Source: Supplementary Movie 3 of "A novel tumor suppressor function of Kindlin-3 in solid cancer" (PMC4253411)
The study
The authors change the level of Kindlin-3, a cytoplasmic protein that binds integrins, in cultured human tumour cells and test what it does to their behaviour.

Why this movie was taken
It is the control for a comparison with Kindlin-3 knockdown cells, imaged during adhesion. The cells are SKMEL28 human melanoma cells carrying a control shRNA (label 'Control-shRNA SKMEL28 cells'). The view is a single greyscale panel that looks like phase contrast, with no fluorescent marker visible. Imaging was on a Nikon BioStation IM live cell recorder; 20x and 40x objectives are given for live imaging, but which was used here is not stated. The legend gives one frame every 3 min for 24 h; the file may cover only part of this, and many of its frames are repeats. No clock or scale bar is visible in the frames supplied.

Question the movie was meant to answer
How do control cells behave on the substrate over the hours of imaging, in shape, attachment and position?

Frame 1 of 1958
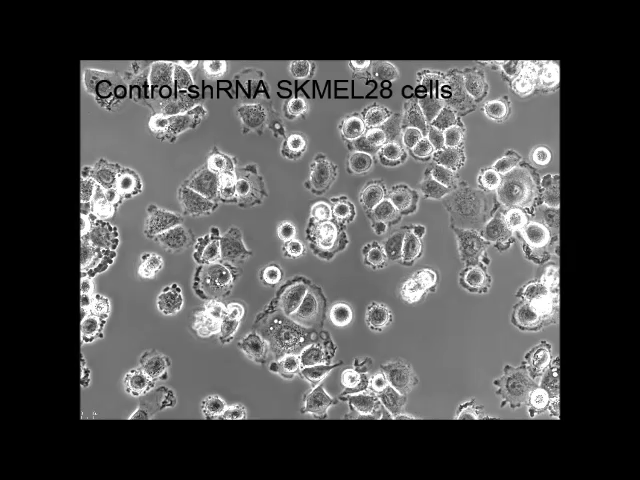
These SKMEL28 melanoma cells are in the process of adhering. Integrins in the plasma membrane grip matrix proteins on the dish, and inside the cell talin and kindlins bind the integrin tails, favouring the active state and linking them to actin. Actin polymerization then pushes the margin outward, while myosin contraction pulls against the new adhesions. The control shRNA should leave Kindlin-3 at its normal level, so this population sets the baseline for spreading, attachment and movement against which knockdown will be judged.

The population is caught at mixed stages. Some cells remain round and tall, bending enough light to shine with strong phase halos; they may be weakly attached, in mitosis or dying, which one frame cannot separate. Others have flattened into thin, granular polygons with visible nuclei, showing that their adhesions already hold them spread. Many cells of intermediate shape carry a fringe of dense knobs around a compact body, probably blebs or short protrusions testing the substrate, though retraction could leave similar edges. Many cells sit in pairs or islands, pressed together along straight borders, which suggests cell–cell adhesion or recent division. Open substrate remains between the groups, leaving room to spread or migrate.

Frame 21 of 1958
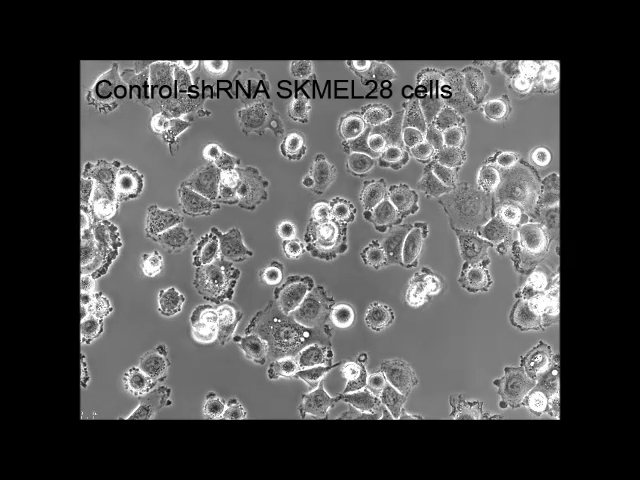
Several cells are converting from tall to spread while hardly moving, as expected if new integrin adhesions hold each advance of the actin-driven margin. In the group at right, a large, strongly haloed cell thins and dims while its ruffled skirt persists below it, and a round neighbour beside the big flat cell also loses its halo. A vacuolated cell left of centre flattens likewise, so some tall cells were clearly viable and still spreading.

The marginal knobs are remodelled within this interval: the lone stalk on the three-cell island disappears as its lower edge becomes broader and knobby, and the isolated cell at lower left swaps large knobs for smaller ones. Such turnover suits blebs or ruffles under actomyosin control, though phase contrast cannot distinguish them.

Spreading is not universal. One cell at upper left draws in its outer lobe while a thin, ruffled process grows from its lower margin, so protrusion and retraction run together in one cell. Some lone round cells stay round. Most straight cell–cell borders persist.

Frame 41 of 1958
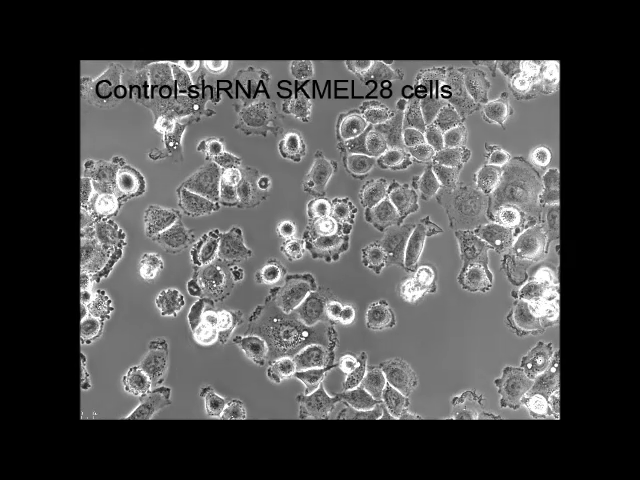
One of the tall, round cells was in mitosis: the smooth, bright cell beside the central island stays a single sphere for nearly the whole interval, then appears as two smaller, touching spheres at its end. An actomyosin ring probably pinched it apart after it rounded up and loosened its adhesions. So roundness in this population does not always mean failed attachment, and division can supply new pairs.

Elsewhere, spreading continues. The round cell atop the upper-left island loses most of its halo and puts out side protrusions, mostly late in the interval. The big haloed cell at right flattens further, while its skirt becomes a folded, ruffled lobe. The spindle-shaped cell in the central pair replaces its knobby tip with a pointed sheet, probably driven by actin.

The upper-left cell's thin process has broadened and ends in a ruffle, as expected of continued actin-driven protrusion. Most bodies and borders still hold their places, so edges remodel faster than cells travel.

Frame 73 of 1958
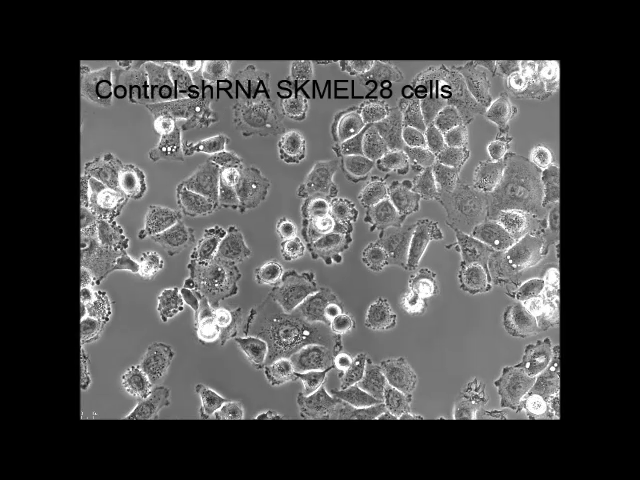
Adhesion is now consolidating into broad contact. The large cell at right turns the folded lobe of its skirt into a thin sheet filling the gap between neighbours, probably as actin-driven advance is secured by integrin adhesions. The granular cell beside the big flat cell loses most of its halo and becomes polygonal. The cell atop the upper-left island stretches into a flattened wedge, while its neighbour's former process becomes a broad base, so that protrusion has become lasting contact.

Not every advance lasts. A cell in the far-left island extends a thick process to a small round cell, loses it, then extends another, suggesting that early contacts can fail under contractile pull. The central spindle cell's pointed sheet folds and returns to a ruffled, knobby end.

The mitotic daughters remain touching but reorient, and the lower one is larger and less bright, perhaps beginning to respread. Many bodies still barely move, though the small reshaping cells shift noticeably.

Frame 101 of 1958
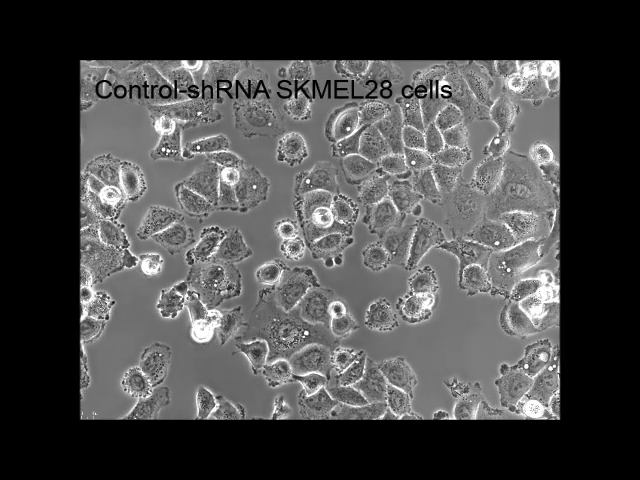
Late-adhering cells are now gripping the substrate, while spread cells extend into the remaining gaps. The small bright sphere below the large central cell stays round at first, then loses most of its halo and gains a knobby, flattened margin. Bright cells in the free cluster right of centre do the same beside a companion that stays bright. These switches are quick compared with the slow widening of established cells, probably because integrin engagement lets actin push out a margin that was already primed.

The central spindle cell sends a curved lobe toward the right-hand group as a neighbour's thin process thickens into a broad arm. The two meet and keep contact, joining the groups. The big flat cell also advances its outer edge late in the interval.

In the far-left island, the process seen earlier withdraws from its round neighbour, and a knobby edge later nears it again. The mitotic daughters now differ: the lower one loses its halo and becomes angular, so respreading has begun there, while the upper one stays a bright sphere. Cells from one division can therefore regain adhesion on different schedules.

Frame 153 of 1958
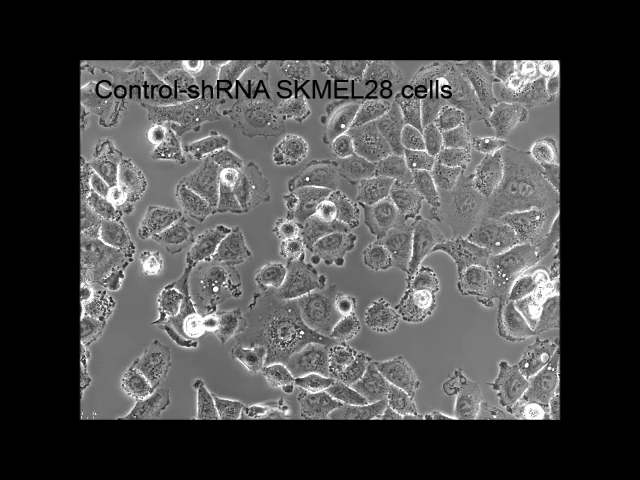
Cells are now polarising their advance as well as spreading. Below the vacuolated cell at left, a compact cluster of knobs gives way to a long, curved cell extension that hugs its neighbour and reaches the pair above, while a thin sheet with a dark, ruffled rim fans into open substrate at the opposite end. Most of this extension appears in the first two-thirds of the interval and then persists, probably because actin-driven advance is secured by integrin adhesions.

In the central group, the ruffled upper cell narrows into a wedge pointing at a pair of small round cells that has been there from the start, and its lower border swings round and shifts upward. Front advance coupled to rear contraction would explain this, although neighbours may also push. The spindle cell right of centre extends its lower end until it touches the free cluster.

The far-left island's lobe stays active near its round neighbour but breaks into knobs and ends withdrawn. Of the mitotic daughters, the lower is now a flat cell with a ruffled edge, while the upper keeps its halo and only late grows a ruffled margin. The small round pair in the central group stays compact and knobby.

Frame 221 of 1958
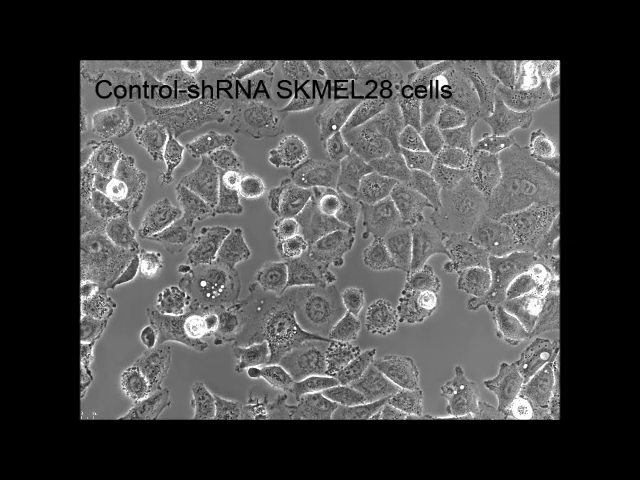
Adhesion is proving reversible: a fully spread cell lets go while rounder ones settle. In the island between the far-left and central groups, the outermost flat cell draws in its thin sheet, compacts against its bright round neighbour and ends as a smooth, haloed sphere. The smooth outline suits mitotic rounding, in which cells generally disassemble adhesions and stiffen their cortex, but no division has followed yet, so simple detachment remains possible.

The opposite switch occurs at upper left, where a bright sphere first grows marginal knobs, then flattens into a polygon as its triangular neighbour narrows into a tailed spindle. Beside the large central cell, the upper mitotic daughter also loses its halo late and becomes angular, so both siblings have now regained the substrate, the upper one long after the lower.

The long extension hugging the vacuolated cell proves temporary: it withdraws midway, and its probable owner later broadens below, suggesting that contraction overcame its adhesions. The far-left lobe reaches its round neighbour, falters, then regains contact as a smooth sheet. The small round pair in the central group stays compact.

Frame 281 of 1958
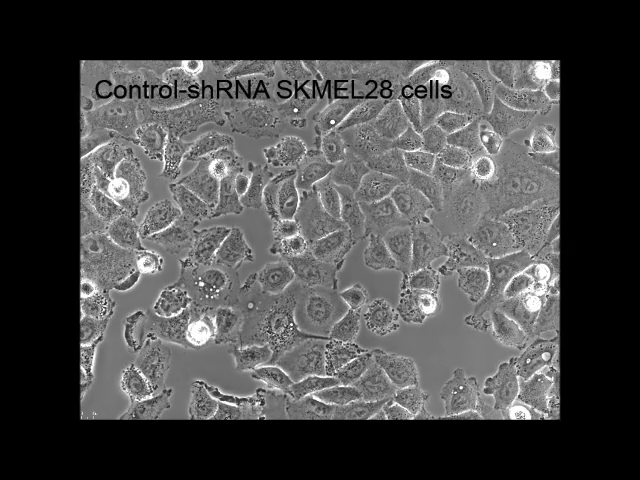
Division and readhesion are now linked in one cell: the sphere that rounded up between the far-left and central groups elongates early, then resolves into two bodies. This favours mitotic rounding over simple detachment, the alternative I left open, though the split looks unequal. The outer, presumed daughter flattens by mid-interval, while its partner stays compact and only later becomes a narrow oval. Probably the outer one rebuilt integrin adhesions sooner. The older mitotic daughters beside the large central cell are both angular and stay attached, while the small round pair in the central group loses some of its halo but remains compact.

Elsewhere, the haloed sphere inside the central island flattens into a wedge between neighbours. At lower left, a compact dark knot at the tip of a granular cell's extension grows knobs, then opens into a crescent with a thin, ruffled margin, so it is probably that cell's folded front. A knobby cell on the bottom edge spreads a long, dark-rimmed sheet into open substrate. Both suggest actin-driven protrusion.

Beside the big flat cell, a spread cell abruptly becomes a bright sphere late in the interval, perhaps entering mitosis.

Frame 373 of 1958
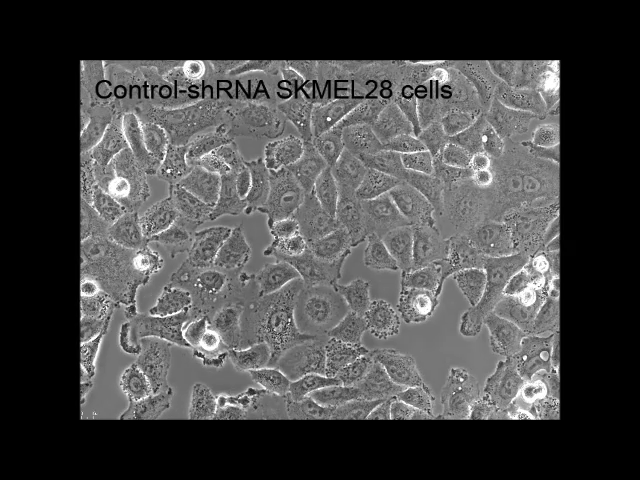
Mitosis now completes in another fully attached cell: the sphere beside the big flat cell stays single through the first half of the interval, then splits into two touching spheres, confirming the mitotic entry I suggested. A further cell near the lower right rounds up early, stays a sphere, and is pinching into two by the end. Meanwhile, the bright cell atop the upper-left island loses its halo and flattens among its neighbours, so loss and recovery of spreading coexist.

At lower left, the crescent curls into a compact head with a tail, narrows to a stalk, then reopens as a curved, dark rim on the granular neighbour's extension, as a folding, ruffling front would do. The far-left giant cell's edge advances to meet it, narrowing the gap. By contrast, the bottom cell's long rim breaks into knots and draws back, probably because its adhesions were too few to resist contraction. The small round pair in the central group remains compact and knobby.

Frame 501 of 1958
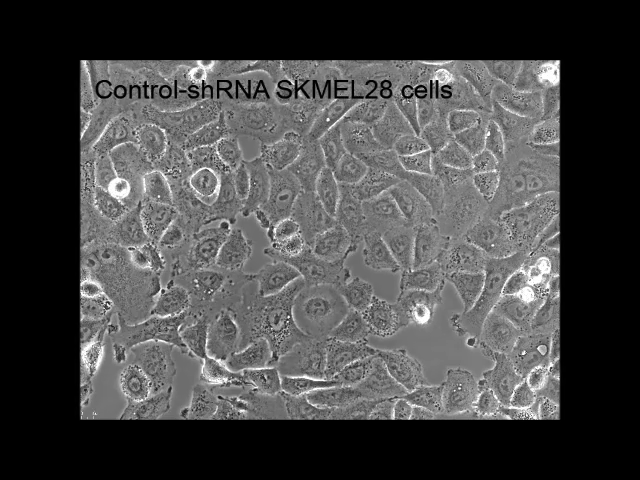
Post-mitotic respreading is now fast and clear. The two daughters beside the big flat cell lose most of their halos in the first third of the interval and end as flattened polygons, probably because they rebuilt integrin adhesions soon after division. Near the lower right, the pinching cell completes its division and both products later dim; a sphere at the top edge also splits midway. In the upper-left island, a flat cell contracts late inside a bright outline, perhaps entering mitosis. The small round pair in the central group is still domed and knobby, so not every compact cell spreads at this pace.

Spreading is also closing open substrate. The giant far-left cell pushes a ruffled margin forward until it meets its knobby neighbour. Below them, a bright sphere flattens early, elongates and drags a fibrous fringe, ending as a wedge bridging its neighbours. A spindle at upper left stretches, apparently loses its tail and occupies the gap below, suggesting front advance followed by rear contraction.

By contrast, the curved ruffle at lower left shrinks to a knot, consistent with poor anchorage.

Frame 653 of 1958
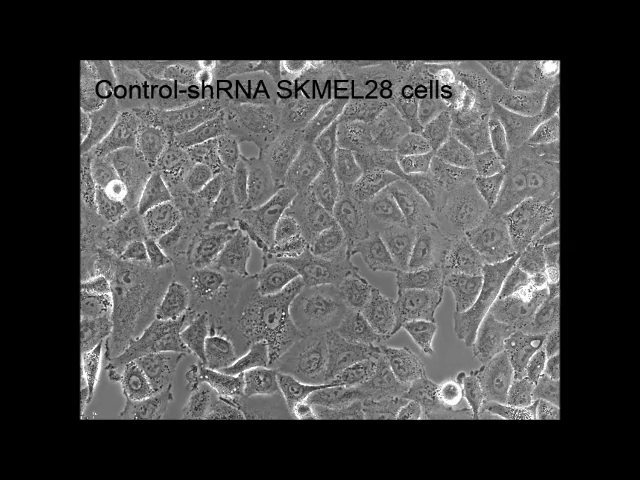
A long-rounded cell finally adheres once it reaches bare substrate. The bright sphere resting on a flat cell left of the right-hand gap shifts to that cell's edge, then drops its halo and opens into a triangle soon after mid-interval. Probably it lacked exposed matrix for its integrins while perched on a neighbour, though delayed recovery from division is possible. The small pair in the central group also yields: its upper cell becomes a triangle and its lower one flattens, after staying compact from the first frame. The sphere at upper left and the bright cluster at far right stay round, so not every rounded cell recovers.

Across the same gap, the long spindle cell replaces its knobby front with a thin sheet that advances, then narrows late into a smooth-edged strip. Tension on an anchored front could do this, but so could the start of withdrawal.

The upper-left island cell completes the mitosis I suspected: it splits before mid-interval and its daughters flatten by the end. Near the top right, another flat cell draws in, stays round, and is dividing amid blebs by the end. A spread cell below the gap rounds up late, perhaps the next to divide.

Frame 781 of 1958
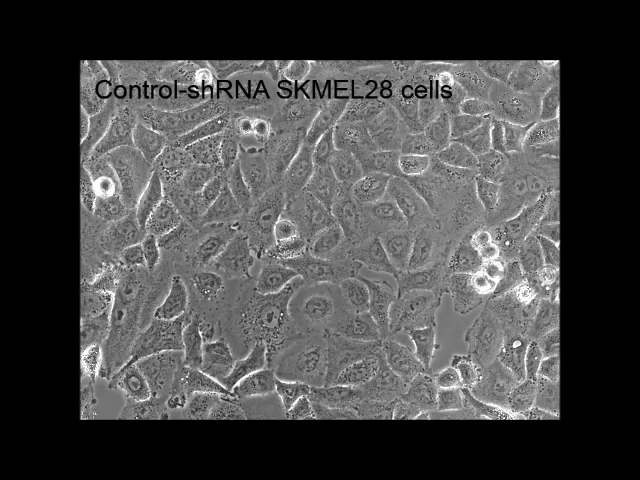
Division now temporarily undoes adhesion in several spread cells. The long spindle cell narrows, pulls its lower end out of the right-hand gap and recoils as a tapered teardrop toward its upper attachment. It becomes a smooth sphere by mid-interval, then splits into two. The late narrowing of its front was therefore probably already withdrawal before mitosis, as integrin adhesions disassembled and cortical tension rose. The cell above it rounds later yet divides in the same period. At upper left, another flat cell rounds early, stays spherical, then elongates and splits.

The suspected mitosis below the gap is confirmed: that cell divides early, and its daughters dim into angular, flattened cells, consistent with renewed adhesion, beside a neighbour that grows a knobby front. Neighbours hold much of the lane the spindle cell left, with a ruffled margin beside the open gap, while the triangular cell lengthens along the gap's left edge. The left-hand sphere shifts but never spreads. The upper cell of the central small pair stays triangular for most of the interval, then contracts into a dome, so regained spreading can be lost again without division.

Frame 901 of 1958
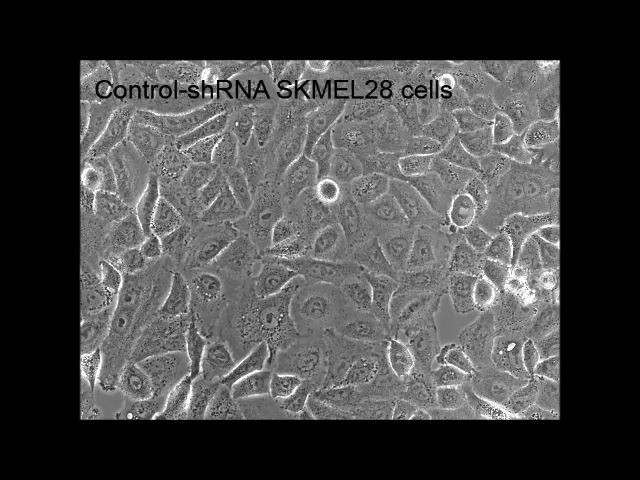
Most recent daughters are now rebuilding adhesion while new mitotic cells let go. Of the two sibling pairs beside the right-hand gap, the upper pair loses its halos by mid-interval and ends as polygons wedged among neighbours. The lower pair recovers unequally: one daughter flattens and the other is only beginning to taper. The upper-left daughters flatten faster, early in the interval, probably because their integrins soon regained enough matrix contact for actin to push outward. The domed upper cell of the central small pair dims and becomes triangular again, so its contraction was reversible.

The triangular cell on the gap's left edge thins and broadens, helping close the gap's lower end. Meanwhile, three flat cells let go late. The one above the sibling pairs becomes oval, lines up a dark chromosome band and ends with two separated bands, so it is in anaphase before it is fully round. One left of the gap contracts around a dark band, probably aligned chromosomes, and one near the centre becomes a sphere. A neighbour of the lower pair also becomes a sphere, then small bright bodies, which could mean division or blebbing death. The left-hand sphere shifts and dims slightly without spreading.

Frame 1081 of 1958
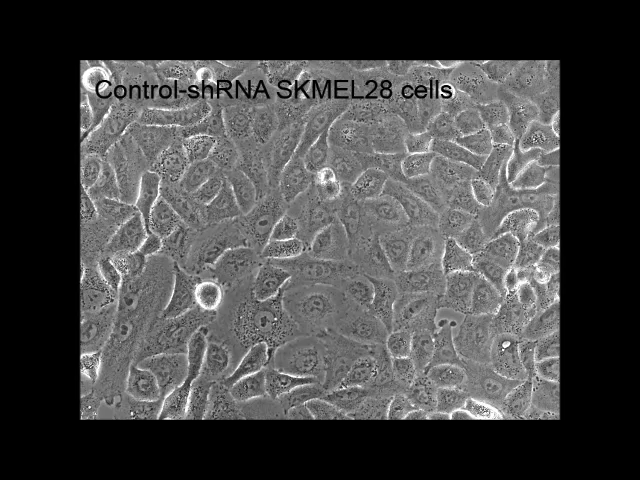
Cells are cycling quickly between mitotic release and readhesion. The oval cell above the sibling pairs, whose chromosomes had already separated, divides early with blebbing edges, and its daughters are flat soon after. The banded cell left of the right-hand gap rounds, splits and respreads almost as fast. The suspected central mitosis is confirmed, but those daughters stay compact and mostly bright, so recovery time still varies. A flat cell left of centre draws in and becomes a smooth sphere late, probably the next to divide.

The lagging sibling of the lower pair is now spread. The bright bodies beside it separate and some flatten into ovals, favouring division over death. The left-margin sphere also dims and spreads around a visible nucleus, so its long rounding was reversible.

Below the gap, a knobby cell opens into a triangle and pushes a dark, ruffled tip inward, leaving only a small patch of substrate. Actin-driven protrusion secured by integrins probably carries it where neighbours do not block it.

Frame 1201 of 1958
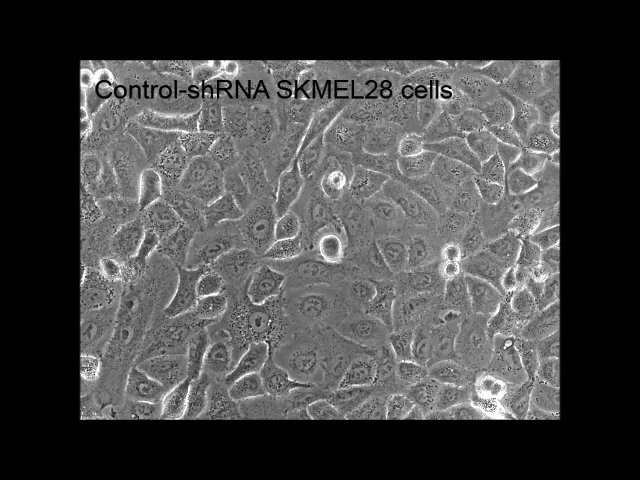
Cell division is now the main source of lost adhesion in a nearly closed sheet, and recovery has gone furthest where mitosis came first. The sphere left of centre elongates and splits early, and its daughters flatten against each other by the end, confirming the mitosis I suspected. A triangular cell in the right-hand group rounds within the first part of the interval, stays spherical, then divides amid violent blebbing. Its daughters smooth into tight spheres and have not respread; blebs there probably vent cortical pressure as the contractile ring closes. A cell near the lower right rounds later and splits by the end, while a flat central cell draws in last, probably entering mitosis.

The remaining patch of substrate shrinks to a slit although the ruffles facing it repeatedly swell and fold, suggesting that neighbours' slow advance closes it as much as one leading tip. Of the central daughters, one stays bright above a flatter body, so delayed spreading, stacking or death remain possible.

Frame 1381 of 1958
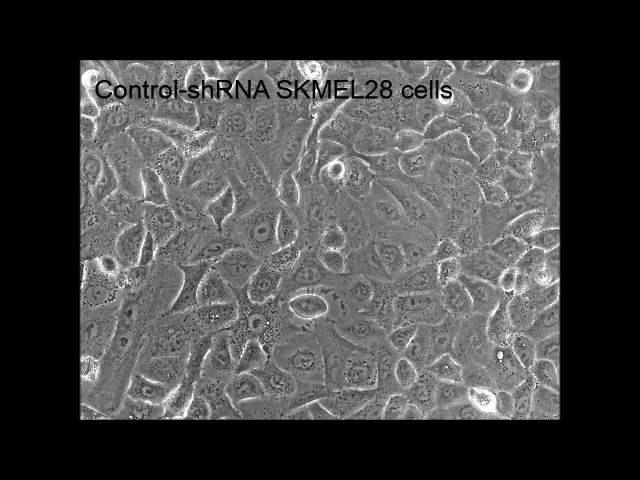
Mitosis and readhesion keep trading places, now in a sheet with almost no free substrate. The central sphere divides early, confirming the mitosis I suspected, and its daughters lose their halos over the second half, ending as touching, partly spread bodies. The pair from the blebbing division at right also dims and flattens into small polygons, so violent blebbing did not prevent readhesion. Last, the large flat cell below the central pair abruptly draws into a bright-edged oval, leaving knobs across its former territory. These may be remnants of its margin as it enters mitosis, though no division has followed yet.

The slit of substrate is gone, yet cells still exchange space. The spindle left of centre loses its long upper tail midway and compacts, probably because contraction overcame its rear adhesions, while the cell below it narrows along the large granular neighbour. The bright central body persists on or beside a flat cell, without respreading.

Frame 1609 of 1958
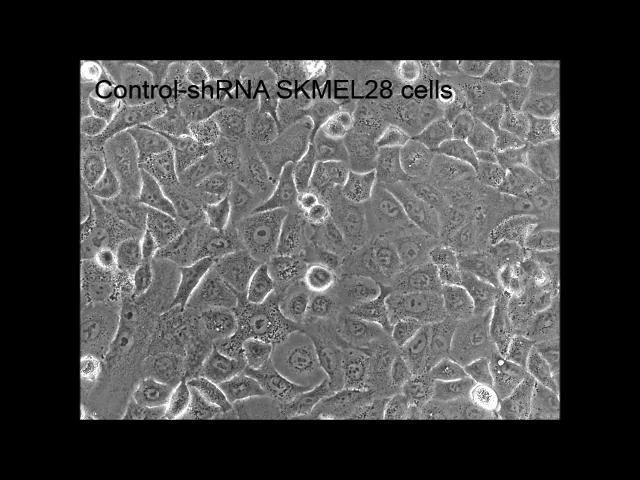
Rounding, division and readhesion complete a full cycle within this interval in the oval cell below the central pair. It becomes a smooth sphere, splits by the first third, and its daughters then lose their halos and end as flat neighbours with visible nuclei. This confirms mitosis and suggests their integrin adhesions re-form readily even in a crowded sheet. The older central pair also flattens into the sheet.

More cells let go in turn. One near the top centre rounds and divides, though its daughters stay bright, while a flat cell above the central pair rounds later and splits by the end. A third, just above the newest flat daughters, is now a sphere containing a band, probably aligned chromosomes.

The bright central body abruptly loses its halo late and seems to open into an arched, spread cell, so its delay was probably not death. Nearby, a slender cell broadens into a triangle, its base reaching along the large granular neighbour, perhaps using space opened as cells round up. The bright lower-right cell never spreads.

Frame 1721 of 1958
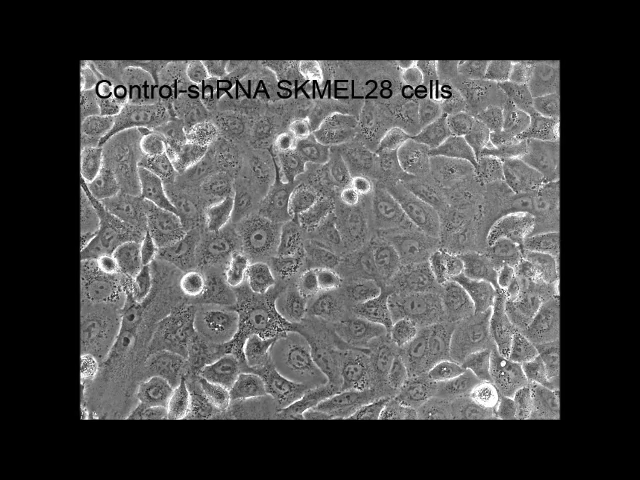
Mitotic release now strikes several neighbours almost together, and a crowded sheet does not prevent it. The broad flat cell near the top centre draws in early, becomes a sphere and splits late, while a polygonal cell to its right follows nearly the same schedule. Such similar timing suggests a stereotyped sequence of adhesion loss, cortical stiffening and cytokinesis. No lasting bare gap marks the flat cell's former territory, so neighbours probably spread into it.

The slender cell I described as broadening narrows again, shortens along its axis and becomes a sphere, so that gain was temporary; it is probably entering mitosis. A cell beside it rounds by mid-interval and ends constricted and blebbing, probably in cytokinesis. Another rounds late at upper left.

The band-bearing sphere divides as expected, and its daughters begin to dim. Two earlier pairs flatten sooner into granular polygons, so readhesion keeps pace, although the bright lower-right cell still does not spread.

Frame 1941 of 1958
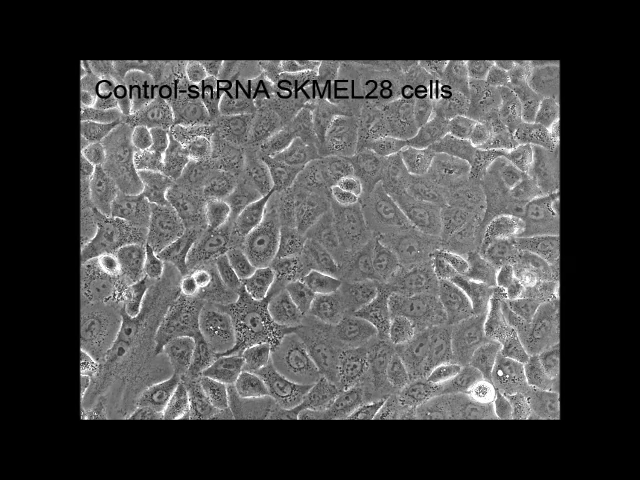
Readhesion now outpaces mitotic release, returning most recently divided cells to the sheet. The blebbing cell I thought was in cytokinesis resolves early into two spheres, which become flat, straight-sided neighbours by mid-interval. The two pairs formed near the top centre also dim: one spreads into polygons, while the other flattens more slowly, its daughters still domed and pressed along a straight border. Probably each rebuilds integrin adhesions at its own pace in the space it released.

The slender cell's suspected mitosis is confirmed: its sphere splits by the first third, but the daughters stay bright and compact. The upper-left sphere divides on similar timing, and its daughters respread sooner. A left-edge cell completes rounding and division within the interval.

Between divisions, attached cells also change shape. The large granular cell with a prominent nucleolus tapers toward a spindle-shaped neighbour, whose thin tail stretches to an adjoining margin, suggesting contractile tension on retained contacts. The bright lower-right cell still fails to spread.

